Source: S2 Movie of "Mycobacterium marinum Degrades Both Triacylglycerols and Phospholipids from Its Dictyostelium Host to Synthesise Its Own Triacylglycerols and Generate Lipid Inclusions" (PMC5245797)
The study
The authors infect the amoeba Dictyostelium discoideum with Mycobacterium marinum, a relative of the tuberculosis bacterium, and ask how the bacteria, which can live in a vacuole or in the cytosol, relate to the host's fat stores and the enzymes that make them.

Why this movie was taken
It follows host lipid droplets live in an infected cell at 24 hours post infection. The host makes Dgat2-GFP (green), a triacylglycerol-synthesis enzyme that earlier work located on lipid droplets; the bacteria express mCherry (red). The amoebae were fed fatty acid before infection. Single panel, live fluorescence, one frame every 5 s; a clock in seconds is printed and reads 350 s at the end. A title card opens the file. The white arrow was added by the authors. Scale bar 2 µm on the title card (the matching figure legend says 3 µm).

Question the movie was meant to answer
Where are the Dgat2-GFP-labelled droplets relative to the bacteria, and how do the two behave over time?

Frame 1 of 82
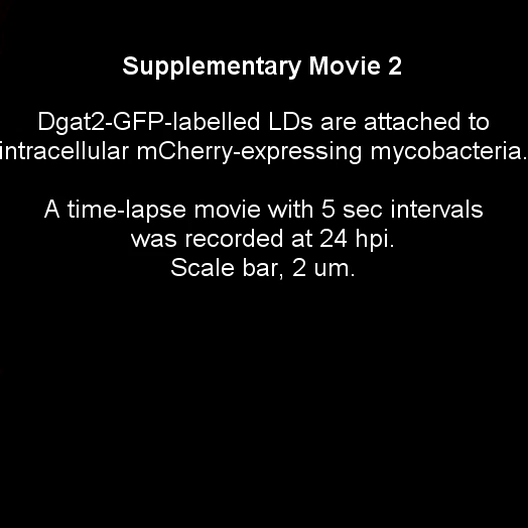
The system is a Dictyostelium amoeba about a day into infection with Mycobacterium marinum, which can live inside a phagosome-derived vacuole or, once that membrane is damaged, free in the cytosol. Because the host was fed fatty acid, it should have activated the lipid to acyl-CoA and stored much of it as triacylglycerol. Dgat enzymes carry out the last step, joining an acyl chain to diacylglycerol. In eukaryotes generally, the product collects between the leaflets of the ER membrane and buds as a droplet coated by a single phospholipid layer. Dgat2 can sit on that monolayer, probably through a membrane-embedded hairpin, so Dgat2-GFP should outline droplets and also mark where triacylglycerol could be made; mCherry marks the bacteria. Mycobacteria are known to use host fatty acids for energy and for their own lipid stores, so lasting droplet contact could give them a supply route.

No cell is visible yet: this frame is a title card, and its statement that droplets are "attached" to bacteria is the authors' reading. To support it, droplets should keep their place on a bacterium as both move; chance crowding would let them drift apart. Proximity alone would not show lipid transfer, or whether a vacuole membrane lies between them.

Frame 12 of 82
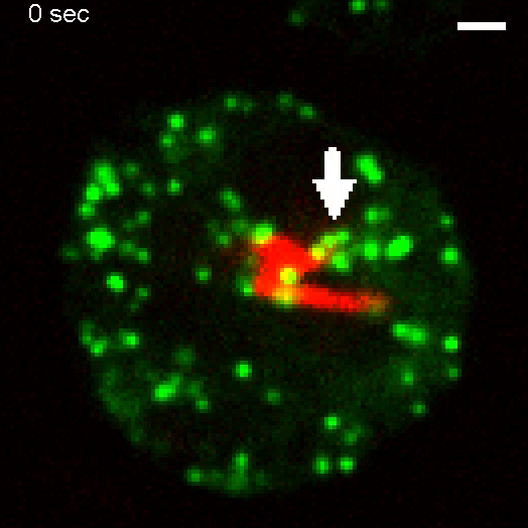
The infected amoeba holds a large lipid store, and part of it already sits against the bacteria when the clock starts. Dgat2-GFP is concentrated on dozens of droplets spread through the cytoplasm, as expected if the fed fatty acid was stored as triacylglycerol. They appear as filled spots, not the outlines I anticipated, probably because most are too small to resolve a rim. The weak signal between them may be enzyme in the ER, or out-of-focus droplets.

The mycobacteria form a compact group near the cell's middle, with one rod-like arm extending outward. Several droplets touch the group's edge, including those at the short projection the authors mark, and two overlap the mCherry signal. That overlap could mean droplets lying above or below a bacterium, so it does not show entry. Most droplets lie elsewhere, so the bacteria have not gathered the whole pool. One time point cannot separate attachment from chance contact.

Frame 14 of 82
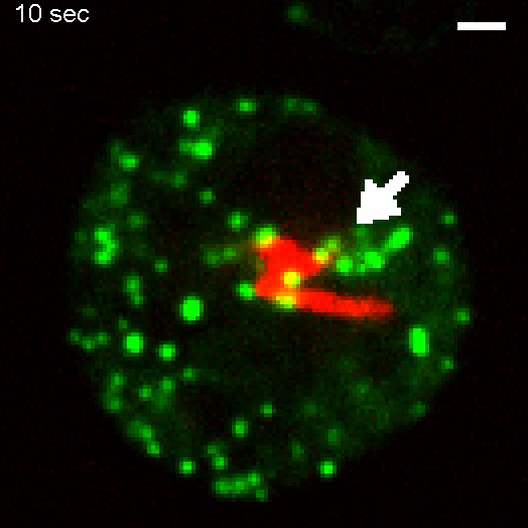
The droplets now separate into two behaviours: those touching the bacteria stay put, while much of the remaining pool moves. Over 10 s, the Dgat2-GFP spots at the bacterial group's corner, edges and short projection, and the one overlapping its middle, keep nearly the same places. Elsewhere the pattern is so rearranged that many droplets cannot be matched after 5 s, and a large one appears in open cytoplasm beside the bacteria. Motor-driven transport or cytoplasmic flow probably moves them, though some simply cross the focal plane.

This favours a physical hold over chance contact, but the bacteria themselves barely shift, so joint movement is still untested. The cytoplasm around them could also just be quieter: the neighbouring droplets beyond the projection remain close by, too. Not every contact lasts, since the faint Dgat2-GFP signal at the long arm's tip, present at 0 and 5 s, is gone by 10 s, through detachment or loss of focus.

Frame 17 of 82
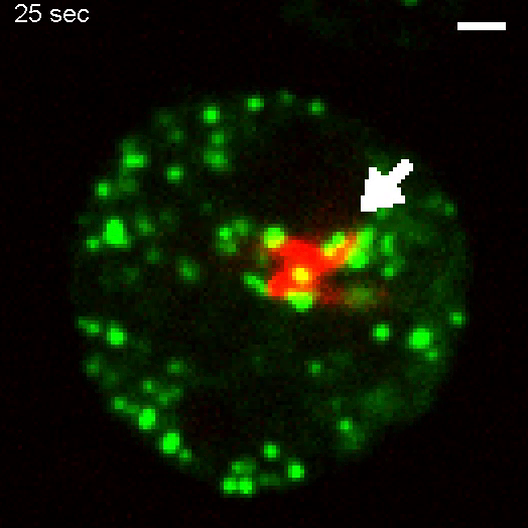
The bacterial group tilts and shifts slightly inside the amoeba, and its attached droplets go with it, the first direct test of joint movement. Over 15 s the long arm fades while the short projection lengthens into a rod. The rest of the group stays bright, so the arm has probably left the focal plane rather than lost its mCherry. Mycobacteria lack swimming machinery, so host cytoskeletal forces or cytoplasmic flow probably turn them, while the cell outline stays nearly fixed.

The Dgat2-GFP droplets at the corner, middle and lower edge shift with the group, by well under a micrometre, and keep their order. The large free droplet beside the group, by contrast, is gone from its place within 5 s. This strengthens the case for a physical hold, though flow carrying both is not excluded.

Droplets now line both flanks of the exposed rod. Some may have been there already, out of focus; at least one on the outer flank probably came from the neighbouring cluster, so new recruitment is unproven.

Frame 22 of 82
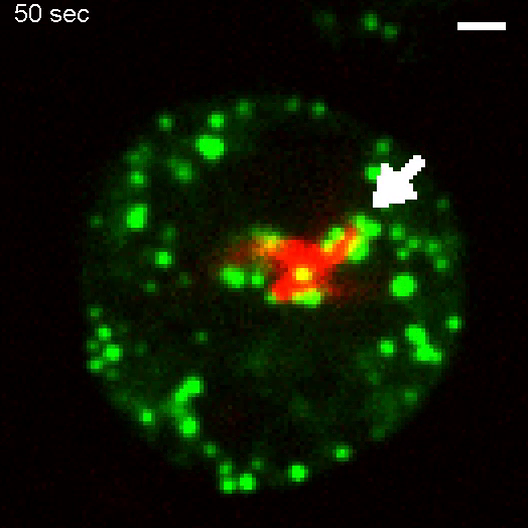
The bacterial group keeps pivoting in the cytoplasm while most of its droplets hold on, so these contacts have now outlasted many rearrangements of the free pool. Over 25 s a second, fainter mCherry arm comes into view beside the corner droplet, as expected if the group tilts and brings another bacterium toward focus. Dgat2-GFP stays at the middle, along the lower edge and on both flanks of the exposed rod, and now also reaches around its tip. That cap could be a flank droplet shifting along or a newly captured one.

Attachment is not equally firm everywhere. The corner droplet dims from about 35 s, probably by leaving focus, and the small droplets below it change spacing repeatedly, suggesting looser tethering. A large droplet appears at 35 s beyond the faint lower arm and hardly moves afterward, without visibly touching it, so staying still does not by itself prove attachment. Free droplets elsewhere bunch into a chain near the cell edge, with no clear fusion.

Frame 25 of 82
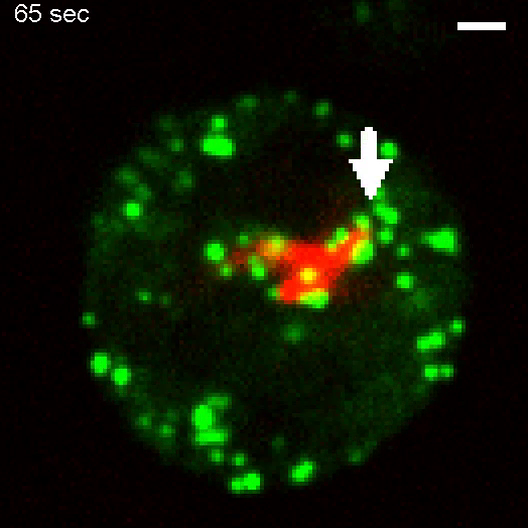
The bacteria's droplet coat now looks like a firm core with a looser edge that exchanges with the free pool. Through another 15 s, Dgat2-GFP droplets hold their places on both flanks of the exposed rod, in the middle of the group and along its lower edge. At the rod's tip, one droplet remains, but its outer neighbour becomes part of a short chain at 55 s and sits across a gap by 65 s. The cap therefore included passing contacts, perhaps droplets clinging to one another rather than to the bacterium.

At the fainter opposite arm, a free droplet moves in from the cytoplasm and ends close to the tip, a possible capture that needs to last. The corner droplet brightens again, supporting its earlier dimming as loss of focus. The large droplet beyond the lower arm is gone by 55 s, leaving a smaller spot nearby; its stillness was temporary, unlike that of the flank droplets.

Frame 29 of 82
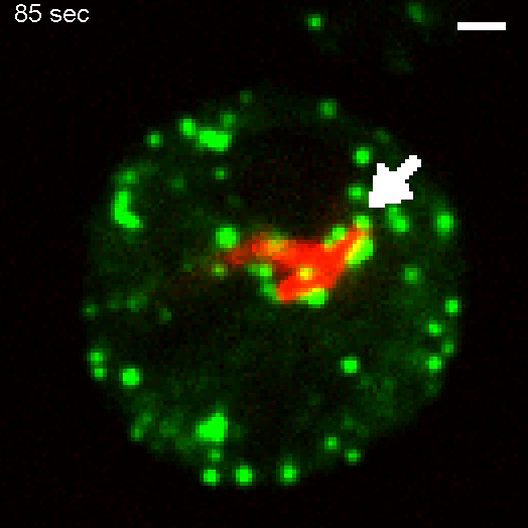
The infected amoeba keeps a stable set of droplets on the bacteria while nearby droplets come and go. Over 20 s the bacterial group barely moves, and Dgat2-GFP stays on both flanks and the tip of the exposed rod, in the middle and along the lower edge. Just off the rod's outer side, the neighbouring chain spreads out and fades by 75 s; a bright elongated spot, probably two droplets, lies close to the tip at 80 s, then sits across a gap at 85 s. Nearness alone therefore does not make a droplet bind. Attachment may need a tether or a free patch of bacterial or vacuole surface.

The possible capture at the opposite arm did not last: that droplet separates by 75 s, and it or another is back near the arm at 85 s. A smaller droplet at this arm's tip stays in place. By 80–85 s faint mCherry reaches farther outward along the same arm, so more of this bacterium is nearing focus; the long arm of the first 15 s, on the other side of the group, has faded to almost nothing. A rounded droplet-free area beside the group, perhaps the nucleus or a vacuole, may limit approach from that side.

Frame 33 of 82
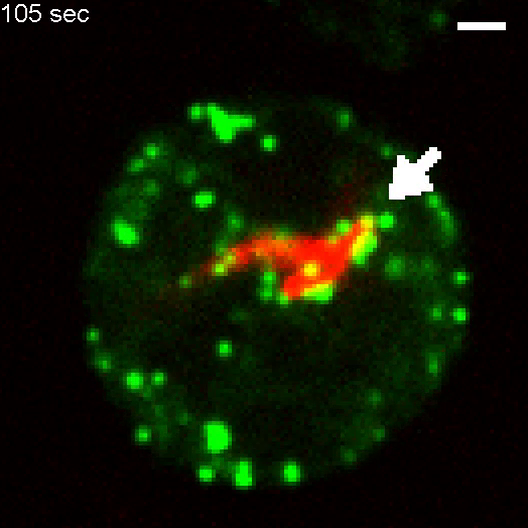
The bacterium forming the opposite arm comes farther into focus carrying droplets, which suggests that the coat extends beyond the core. Between 95 and 105 s its mCherry lengthens toward the cell edge, and small Dgat2-GFP droplets overlap it partway along and farther out. One has kept nearly the same place on this arm since about 55 s; others were probably just picked up, since free droplets lie against its underside at 90–95 s. The large droplet beside this arm at 85 s has left that spot by 90 s, another brief visit.

The firm contacts persist on the exposed rod's flanks, in the middle and along the lower edge, and follow the group's slight shift. The lower-corner droplets keep rearranging, supporting looser tethering there. At the rod's tip, the outer neighbour stays across a gap until 100 s; at 105 s a smaller droplet lies almost against the tip, either a new contact or half of the presumed pair. Faint mCherry beyond the tip probably marks another bacterium out of focus.

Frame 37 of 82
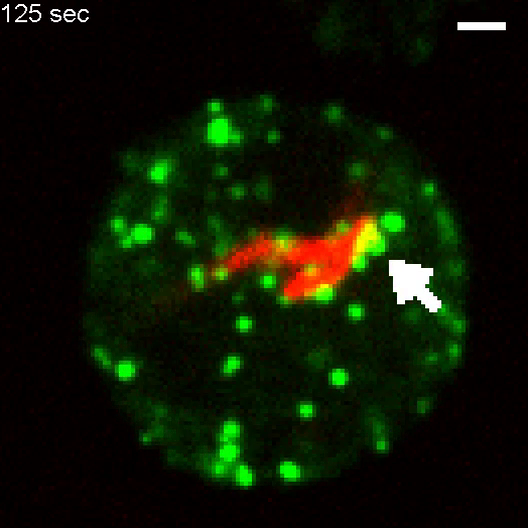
The amoeba keeps the same core of droplets on its bacteria while the free pool is redistributed around them. By 125 s several bright Dgat2-GFP droplets lie in the cytoplasm below the group, which was almost empty at 105 s. Flow or motor transport probably brought them there, some from outside the focal plane. One appears just off the exposed rod's outer flank at 115 s, but none is held there at 125 s, so passing close still does not ensure capture.

The flank and lower-edge contacts persist. At the rod's tip a droplet stays for all 20 s, alternately touching and slightly separated, which fits a loose tether. It looks larger by 125 s, and the outer-flank signal bulges outward. Both changes are too quick to credit to triacylglycerol synthesis; better focus or an added droplet is likelier. The middle droplet dims, probably by leaving focus. On the opposite arm, the droplet partway along persists and another now lies beside it, supporting a coat there too.

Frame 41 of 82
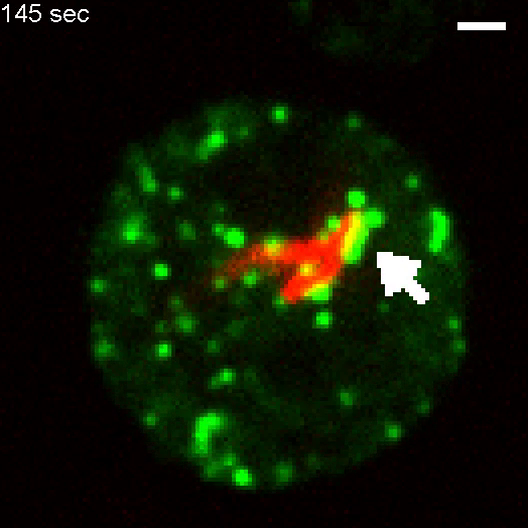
The amoeba's droplet coat thickens at the exposed rod's tip while the core contacts hold. Beyond this tip, faint Dgat2-GFP lies near the out-of-focus bacterium at 125-130 s; by 135 s a droplet has moved closer and brightened, and at 145 s it touches the tip. Its path fits sliding along that bacterium, or coming into focus as the group tilts. The older tip droplet closes its gap by 135 s and stays beside it, again fitting a loose tether.

The group rocks briefly at 130 s: the middle droplet nearly vanishes and the lower-edge signal shrinks while the corner droplet flares, and by 140 s this has largely reversed. These droplets therefore lie at different heights, and dimming there means loss of focus, not detachment. The outer-flank bulge flattens into a band along the rod, probably droplets realigning; fusion is not resolved.

Below the group, a free droplet approaches the lower edge and ends across a narrow gap at 145 s, so capture is unproven. The opposite arm dims and loses its outermost droplet, but droplets nearer the group persist.

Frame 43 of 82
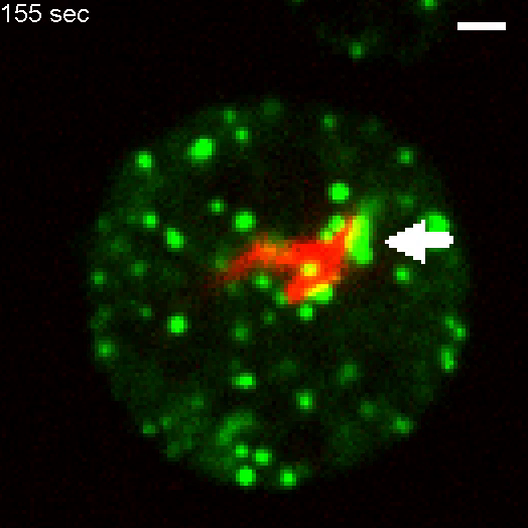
The amoeba's droplet coat loosens at the exposed rod's tip while its core contacts persist, so the thickening I described at 145 s was a brief visit. The newly arrived tip droplet is already pulling slightly away at 150 s and lies across a clear gap by 155 s, while the older one no longer resolves as a separate spot. That older droplet may have left focus, leaving the faint Dgat2-GFP haze there, or slid into the outer-flank signal, which broadens into a wedge. Fusion cannot be resolved.

At the lower edge, the approaching droplet probably makes contact near the corner by 150 s and sits just beneath the edge at 155 s, still a possible rather than proven capture. The middle, both flanks and the lower edge keep their droplets. The corner droplet, where the opposite arm joins the group, dims by 155 s, probably through a slight tilt. In the free pool, a bright chain near the cell edge pivots, then fades, so droplets cluster transiently without bacteria too.

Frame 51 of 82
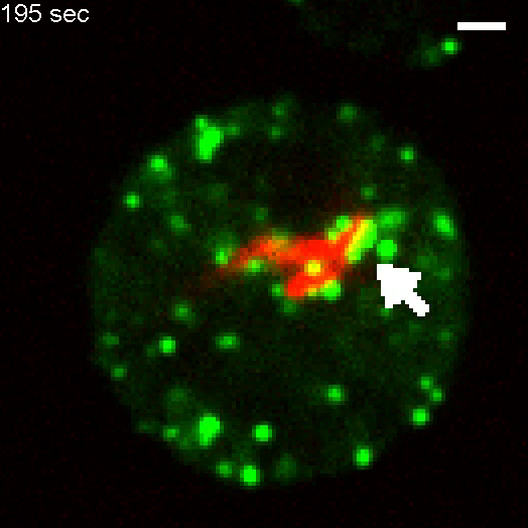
The amoeba's droplet coat exchanges members at the exposed rod's outer flank while the rest of the core holds. The Dgat2-GFP wedge there bulges outward at 180 s; by 190 s a round droplet lies just off the flank, and by 195 s a clear gap separates it from a narrower band still against the rod. A droplet probably left the coat, or one that had been lingering outside since 155 s touched and drew back. Either way, the wedge was several droplets packed together, which argues against fusion.

The possible capture at the lower edge failed: that droplet is gone by 160 s, two lie beneath the edge at 170 s, and both are gone by 175 s. The middle, inner-flank and lower-edge droplets persist. On the opposite arm, droplets near its end and underside recur from 160 s and are distinct at 195 s, supporting its coat.

In the free pool, several droplets line up at 190 s and disperse by 195 s, perhaps along a microtubule, though no track is labelled.

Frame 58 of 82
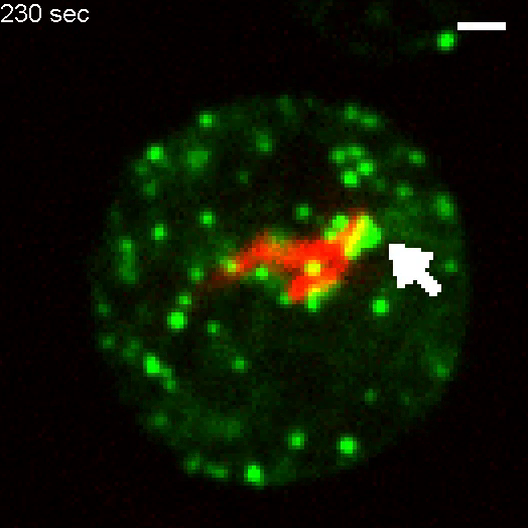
The amoeba's droplet coat regains its thickness at the exposed rod's outer flank, so the loss I described at 195 s was temporary. The round droplet there nearly meets the flank at 200 s and sits across a narrow gap at 205 s. By 215 s, Dgat2-GFP again forms a wedge against the rod that lasts through 230 s. The same droplet probably returned, as a loose tether would allow, though another could have replaced it.

At the lower edge, the long-standing Dgat2-GFP signal fades at 205 s and is back at 210 s, probably a brief loss of focus. A droplet lies just beneath this edge at 215 s, makes contact by 220 s and is still there at 230 s, while a neighbour at similar distance does not bind. This is the best capture candidate there so far, but needs longer. The middle and inner-flank droplets persist; those on the opposite arm shift position.

In the free pool, two large clusters near the cell edge break up by 230 s, and separate droplets gather above the rod. Droplets therefore cluster reversibly on their own, but only those at the bacteria keep lasting positions.

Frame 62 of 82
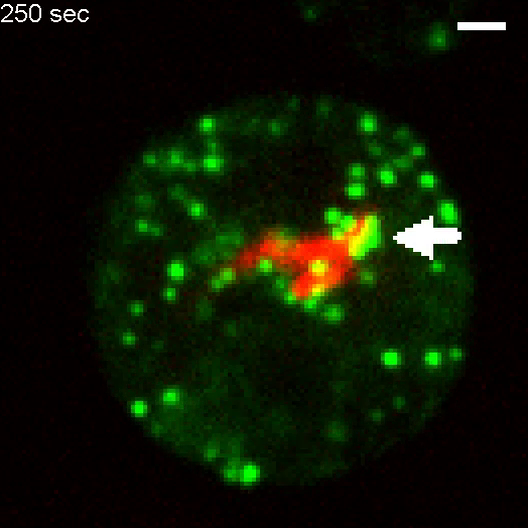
The amoeba's free droplet pool now adds a probable new member to the coat on the exposed rod's inner side. A Dgat2-GFP droplet that sat across a gap at 230-235 s moves in by 240 s and lies against the inner-flank droplet from 245 s. It seems to touch that droplet rather than the bacterium, so it may be clinging to the coat, as I suspected for the earlier tip cap.

On the outer flank, the wedge slims to a smooth band at 235 s without a visible detachment, so a droplet probably slid along or left focus. At the lower edge, the capture candidate remains in contact through 245 s. At 250 s the whole lower-edge signal, one of the most persistent contacts until now, is clearly reduced: its main part has thinned to a small spot overlapping the bacterium, a dimmer spot marks the candidate's place and another droplet lies just off the edge. Droplets may have left, or this edge may be tilting out of focus.

The middle droplet persists. The opposite arm dims again, probably by tilting. Above the rod, a tight cluster breaks up by 240 s without any of its droplets clearly binding.

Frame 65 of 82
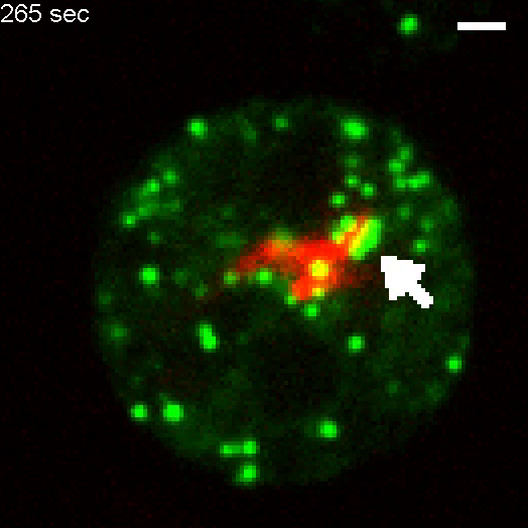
The amoeba's newest droplet pulls away from the coat again, so the gain on the exposed rod's inner side has not yet lasted. That droplet already stands off at 255 s, nearly meets the inner-flank droplet again at 260 s and lies across a clear gap by 265 s. Droplets probably stick to one another less firmly than the core droplets are held at the bacteria. Just above it, a pair drifts, appears as one elongated spot at 260 s and resolves into two by 265 s, showing again that close packing is not fusion.

At the lower edge, the main Dgat2-GFP signal keeps shrinking. The capture candidate's place brightens by 260 s, but a slight separation remains at 265 s, which fits a loosely tethered droplet returning to focus, or replacement by a neighbour.

The middle droplet, both flanks and the droplets beneath the opposite arm persist, and the bacteria barely move. In the cytoplasm below them, a round body about 3 µm wide that excludes Dgat2-GFP, perhaps the nucleus or a vacuole, has become distinct since about 245 s. Other cell contents are therefore shifting through the focal plane too, not only the bacteria.

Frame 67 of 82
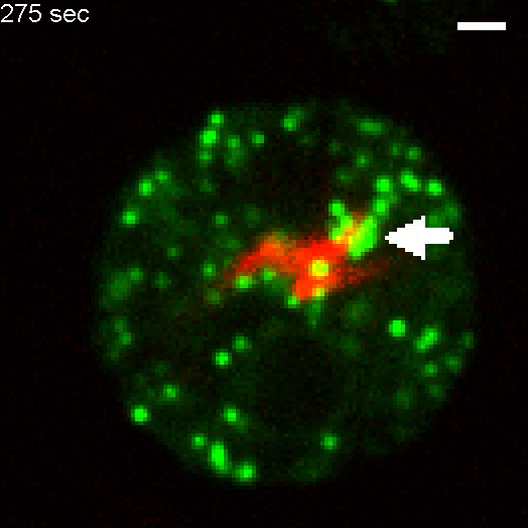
The amoeba's droplets re-engage both sides of the exposed rod. On the inner side, a droplet meets the inner-flank droplet at 270 s and is still against it at 275 s, forming a short stack pointing away from the rod. It is probably the one that stood off at 265 s; such repeated returns suggest a weak tether. Near the outer flank, two Dgat2-GFP droplets line up by 275 s, the nearer almost touching the rod's tip. They probably come from the neighbouring cluster, and capture is unproven.

At the lower edge, the capture candidate dims to a streak pointing away from the bacteria by 275 s, so it is leaving focus or detaching. Of the once broad signal on this edge, only a small droplet at the corner and one overlapping the bacterium beside it remain. At the same time the lower arm's mCherry strengthens and lengthens, consistent with a slight tilt that takes one part out of focus and brings another in. The middle droplet and both flanks keep their signal, while droplets beneath the opposite arm shift, again suggesting looser contact there.

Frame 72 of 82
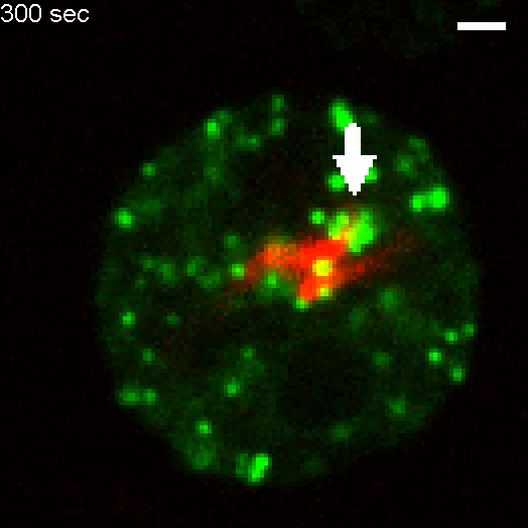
The amoeba loses its loosely held droplets again while the core set turns slightly with the bacteria. The exposed rod and the lower corner shift in opposite directions, as a small pivot would produce, by about half a micrometre or less. The Dgat2-GFP droplets at the flanks, middle and lower corner move with them, which again favours a physical hold over quiet cytoplasm.

On the inner side, the stack stretches into a chain by 290 s. A droplet still touches the flank at 295 s but sits across a gap at 300 s. Droplets beside the outer flank come close at 280 s and are gone by 285 s, so neither approach became lasting attachment. The lower-edge capture candidate has also disappeared by 280 s, through detachment or loss of focus.

The lower arm's mCherry reaches farther outward while the opposite arm's shortens at 285-290 s, then partly returns, consistent with tilting. Droplets along the opposite arm keep changing position, so contact there remains loose.

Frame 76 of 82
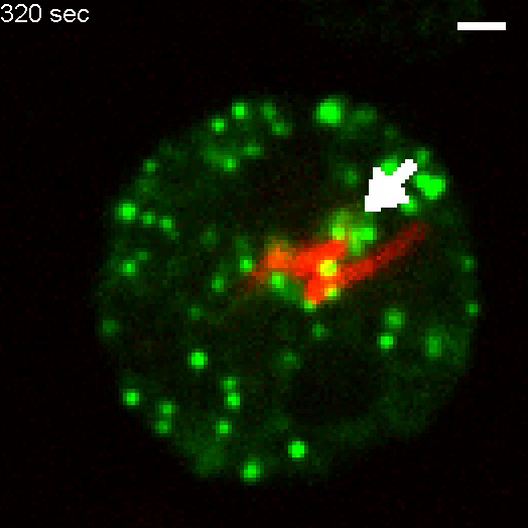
The amoeba's bacterial group tilts again and brings an almost bare mycobacterium back into view. Between 300 and 315 s the lower arm's mCherry sharpens into a complete rod while the exposed rod beside it dims, as expected if one rises into focus and the other leaves it. This is probably the long arm seen in the first 15 s: it springs from the same side of the group and its faint trace lingered there, though its angle has swung by about 40°. Along it almost no Dgat2-GFP appears beyond the base, as at the start, and a droplet passing near its tip at 315 s is not held there at 320 s. Droplet binding therefore differs between bacteria, or along their surface, perhaps with the state of the vacuole membrane, which is unlabelled.

On the exposed rod's outer flank, a bulge resolves into a separate droplet at 310 s, and a bright droplet lies farther out at 315 s, probably the same one leaving. The flank signal also shrinks, though defocus contributes. The inner-side visitor is gone by 305 s.

The middle and lower-corner droplets hold. The droplet at the opposite arm's end shifts to its upper side, while one beneath that arm brightens and stays.

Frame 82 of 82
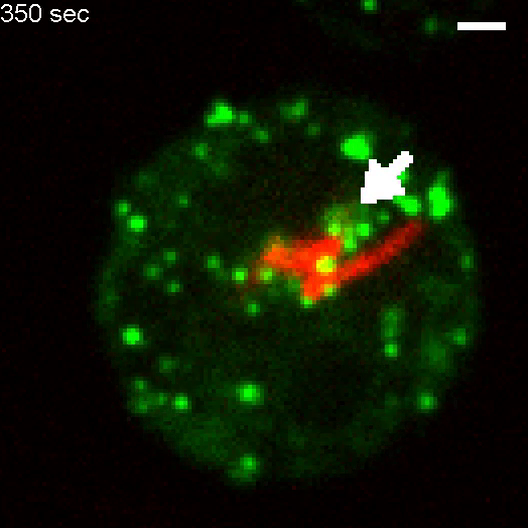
The amoeba ends the movie with the same core of droplets on its bacteria, while contacts at the margin keep loosening. The middle droplet and the lower-corner pair hold for all 30 s and follow the group's very slight shift. At the exposed rod's outer flank, Dgat2-GFP resolves into separate droplets: the outermost stands off by 340 s, draws closer at 345 s and is still distinct at 350 s, with a smaller one beyond it, again fitting a loose tether rather than fusion. The lower arm stays in focus and still lacks droplets along its length, although large ones gather near its tip, so abundance alone does not decide binding. The droplet beneath the opposite arm dims at 330–340 s before signal returns, so its contact or focus is less steady than the core's.

Over about six minutes, selective retention plus small joint movements favour attachment of some droplets, with reversible exchange around them. Neither lipid transfer nor the membrane between them is shown.

